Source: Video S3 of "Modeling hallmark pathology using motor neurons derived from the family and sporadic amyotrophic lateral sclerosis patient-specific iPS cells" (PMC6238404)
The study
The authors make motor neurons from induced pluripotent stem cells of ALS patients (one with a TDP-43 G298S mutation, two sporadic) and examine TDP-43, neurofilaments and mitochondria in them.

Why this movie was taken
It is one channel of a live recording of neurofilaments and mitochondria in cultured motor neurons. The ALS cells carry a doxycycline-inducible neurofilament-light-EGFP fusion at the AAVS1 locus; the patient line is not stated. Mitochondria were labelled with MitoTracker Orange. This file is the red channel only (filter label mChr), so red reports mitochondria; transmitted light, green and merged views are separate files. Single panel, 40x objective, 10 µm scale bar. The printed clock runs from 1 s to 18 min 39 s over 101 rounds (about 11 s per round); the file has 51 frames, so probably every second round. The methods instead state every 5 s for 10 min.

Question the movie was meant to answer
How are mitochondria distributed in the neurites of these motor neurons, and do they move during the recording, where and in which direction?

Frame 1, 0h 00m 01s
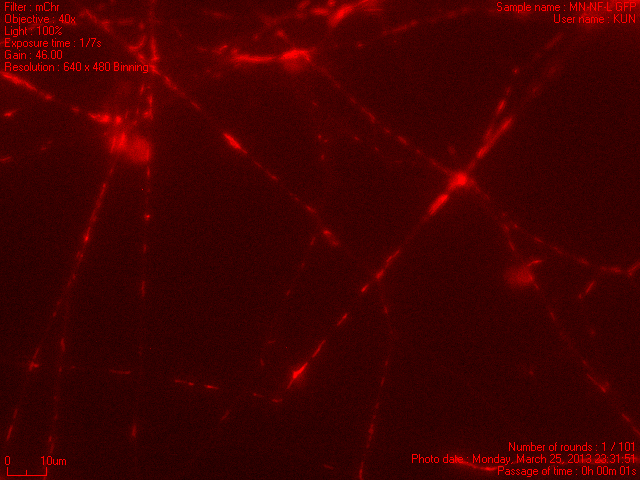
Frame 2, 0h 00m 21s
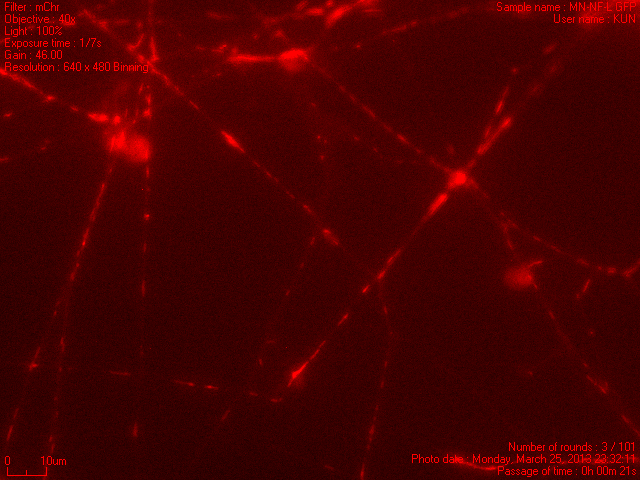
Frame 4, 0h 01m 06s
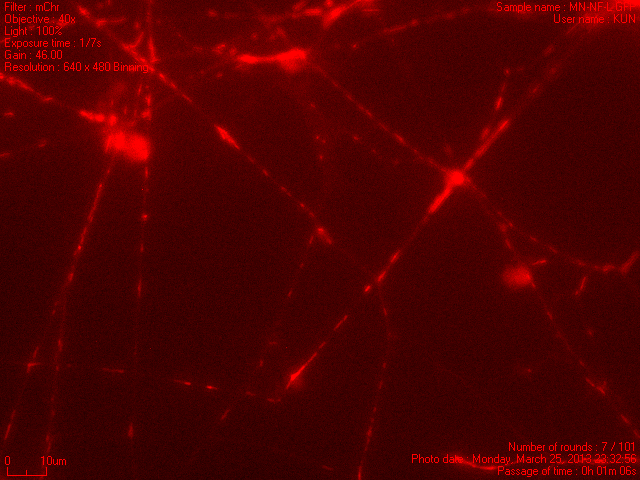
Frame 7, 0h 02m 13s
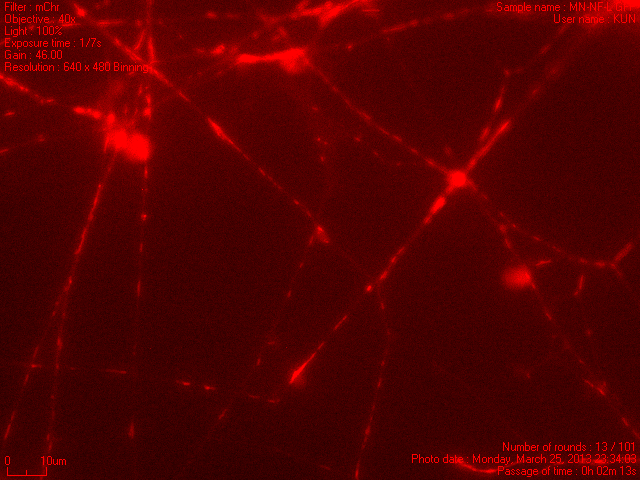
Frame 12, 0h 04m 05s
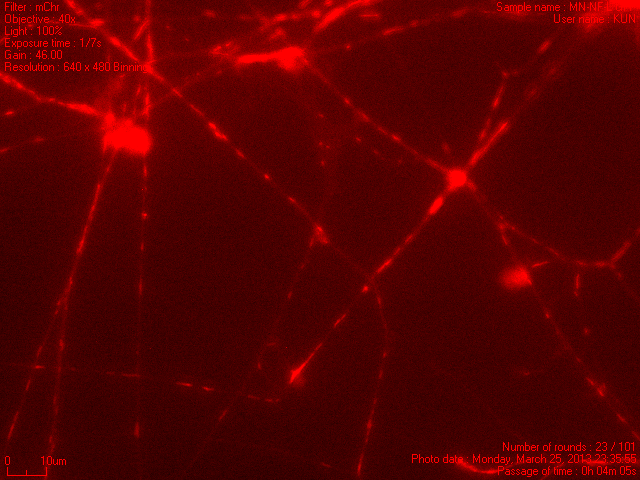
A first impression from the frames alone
Mitochondrial rods lose contrast at different times on different neurites, while cell bodies fill with smooth signal. Seen: the descending neurite and the neurite below the crossing become nearly continuous smooth lines by about frames 16-28. On the thin transverse neurite near the bottom, and on the one crossing at the branch point, separate rods remain visible to about frames 28-35 and then fade. Over the same period the round bodies and the body at the crossing brighten until they saturate. Established: MitoTracker dyes load according to membrane potential, and strong illumination of loaded mitochondria can depolarise them and release dye. Inference: bleaching or a uniform rise in illumination should act similarly everywhere, so a neurite-by-neurite order would point to mitochondria failing branch by branch, or to dye spreading from the bodies into attached processes. Differences in neurite thickness, starting brightness or local glow could also produce the apparent order. If real, the order could reveal locally vulnerable mitochondria in these ALS neurons.

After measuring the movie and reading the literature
Neurites fill with mitochondrial dye at different times
In one 18-minute recording, the gaps between dye-stained mitochondria fill with signal early in 8 of 15 measured stretches of neurite and about 5 minutes later in 3, even where early and late neurites share the same light; light damage is the likeliest cause but was not tested.

MitoTracker Orange marks separate rods in these neurites at the start; later many neurites look like smooth red lines. The first reader saw that this happens at different times on different neurites. That is right. Of 15 tracked segments, 8 lose a quarter of their rod-to-shaft contrast at frames 16-20, 3 do so at 31-32, and 4 cannot be placed. The three late segments are two stretches of probably one process. As they fill, early neurites are already dimming, and the event is visible by eye. Two further thin processes never fill; their rods simply fade.

The order is not a property of the place. In both pairs examined, where neurites cross or leave one branch point, times differ by 12-14 frames, about 4-5 minutes, under the same light. A bright dot keeps its width, so focus is not the reason.

What the filling means is less secure. Missing tests are decisive: there is no potential-independent marker, uncoupler, lower light dose, unexposed field or control line, and all four files are one recording. Light-driven loss of mitochondrial potential with dye release is my best explanation, at about 55%. Supporting it, rod signal above the shaft falls as the shaft rises, most clearly on the left transverse stretch. Against it, rods on the lower diagonal and right transverse stretch hardly dim during the event, while total signal rises by roughly a quarter to a third. De-quenching could do that, but so could oxidation of the reduced dye used here, or dye entering from the bright bulb between the two late stretches.

The reader's other readings are weaker. The bodies are near saturation by frames 2-4 and the whole field brightens early. No front travels along the transverse neurite, though diffusion could hide one. ALS vulnerability cannot be addressed.

The nearest paper I opened finds that injured axons lose potential at their own times; light-induced collapse with a related dye is known from an abstract I did not open in full. The source paper uses the recording for movement into inclusions, and Fig 5C shows smooth neurites without comment. What remains new is modest.

A post hoc lead is that neurofilament-EGFP-positive segments go earlier: 6 of 6 have lost more contrast by frame 24 than 3 of 3 negative ones. But one positive segment (TopMid) is not clearly early, GFP level does not rank the effect, and a negative segment does fill later. I give this 15%.

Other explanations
1. Oxidation of remaining CM-H2TMRos (the reduced dye) in the cytoplasm, process by process: about 20% as main cause of the order. Fits the rising totals and unchanged rods. It is also the likeliest cause of the early field-wide rise. Against: abrupt late onset. Needs an oxidised or non-potentiometric dye; not available.

2. Dye entering from bodies or the bulb: about 15%. Transv rises together at frames 31-35 over about 200 px, with no travelling front, but cytoplasmic diffusion could hide a front at 22 s sampling, and the bulb sits between the two late stretches. Not excluded.

3. Uniform bleaching or lamp change: under 3% for the order; bleaching fits Mid and TopThin. A bright dot used as reference is noisy (1696 at start, about 1350 late) and its identity is assumed.

4. Focus or drift: under 5%. About 12 px non-rigid movement, but dot width stays 1.85-2.09 px and shafts stay sharp.

5. Thickness or body glow: contributes to some early neurites; one matched pair argues against it as a full account.

6. GFP in red. Constant bleed-through does not fit DescU, TopMid, BelowX or Vert, where green fades (DescU 57 to 2.9, BelowX 22 to 0.4) as red shaft rises; on Cross green persists (48-97), so it is not excluded there. Green-to-red conversion: about 5%; GFP-negative lower Diag also fills, though the GFP inclusion does gain red (37 to 89, then 60).

7. ALS-specific vulnerability: untestable here.

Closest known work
Nearest opened: PMC8612704 (passages read). Single-axon imaging of mouse sensory axons after injury: mitochondria stall and lose TMRM, with absolute timing varying greatly between axons. Same: each axon has its own time. Differs: axotomy/SARM1, hours, no illumination effect, no paired crossing neurites.

PMC6160719 (passages read): laser phototoxicity depolarises TMRM-loaded axonal mitochondria in vivo; transport effects depend on axon calibre. Differs: focal deliberate damage.

PMC6009383 (NOT opened, abstract opening only): CMXRos plus laser on half of a cell's mitochondria causes potential loss in the rest. Probably the nearest in mechanism, in non-neuronal 143B cells.

PMC3587568 and PMC9146742 (not opened): TMRM waves in hippocampal neurons; photon-stress depolarisation in heart cells. PMC7405548, PMC4493561 (not opened): GFP green-to-red conversion.

Left as new: only the neurite-by-neurite timing under ordinary imaging light in this culture, from one field. My search covered 10 queries at most.

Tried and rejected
First tracing was about 20 px off and let segments slide; redone. Per-segment onset fits were poor on many early neurites; used only to look for a front on Transv. Four segments could not be placed (upper Diag, a bundle; TopMid; Right, which runs over a body; lower Vert, too dim). Cross slides lengthwise with the moving inclusion. The reference dot is noisy. Body filling after frame 4 is lost to saturation. A clean rod-to-shaft transfer was sought and not found on right Transv. Checks failed on image shape.

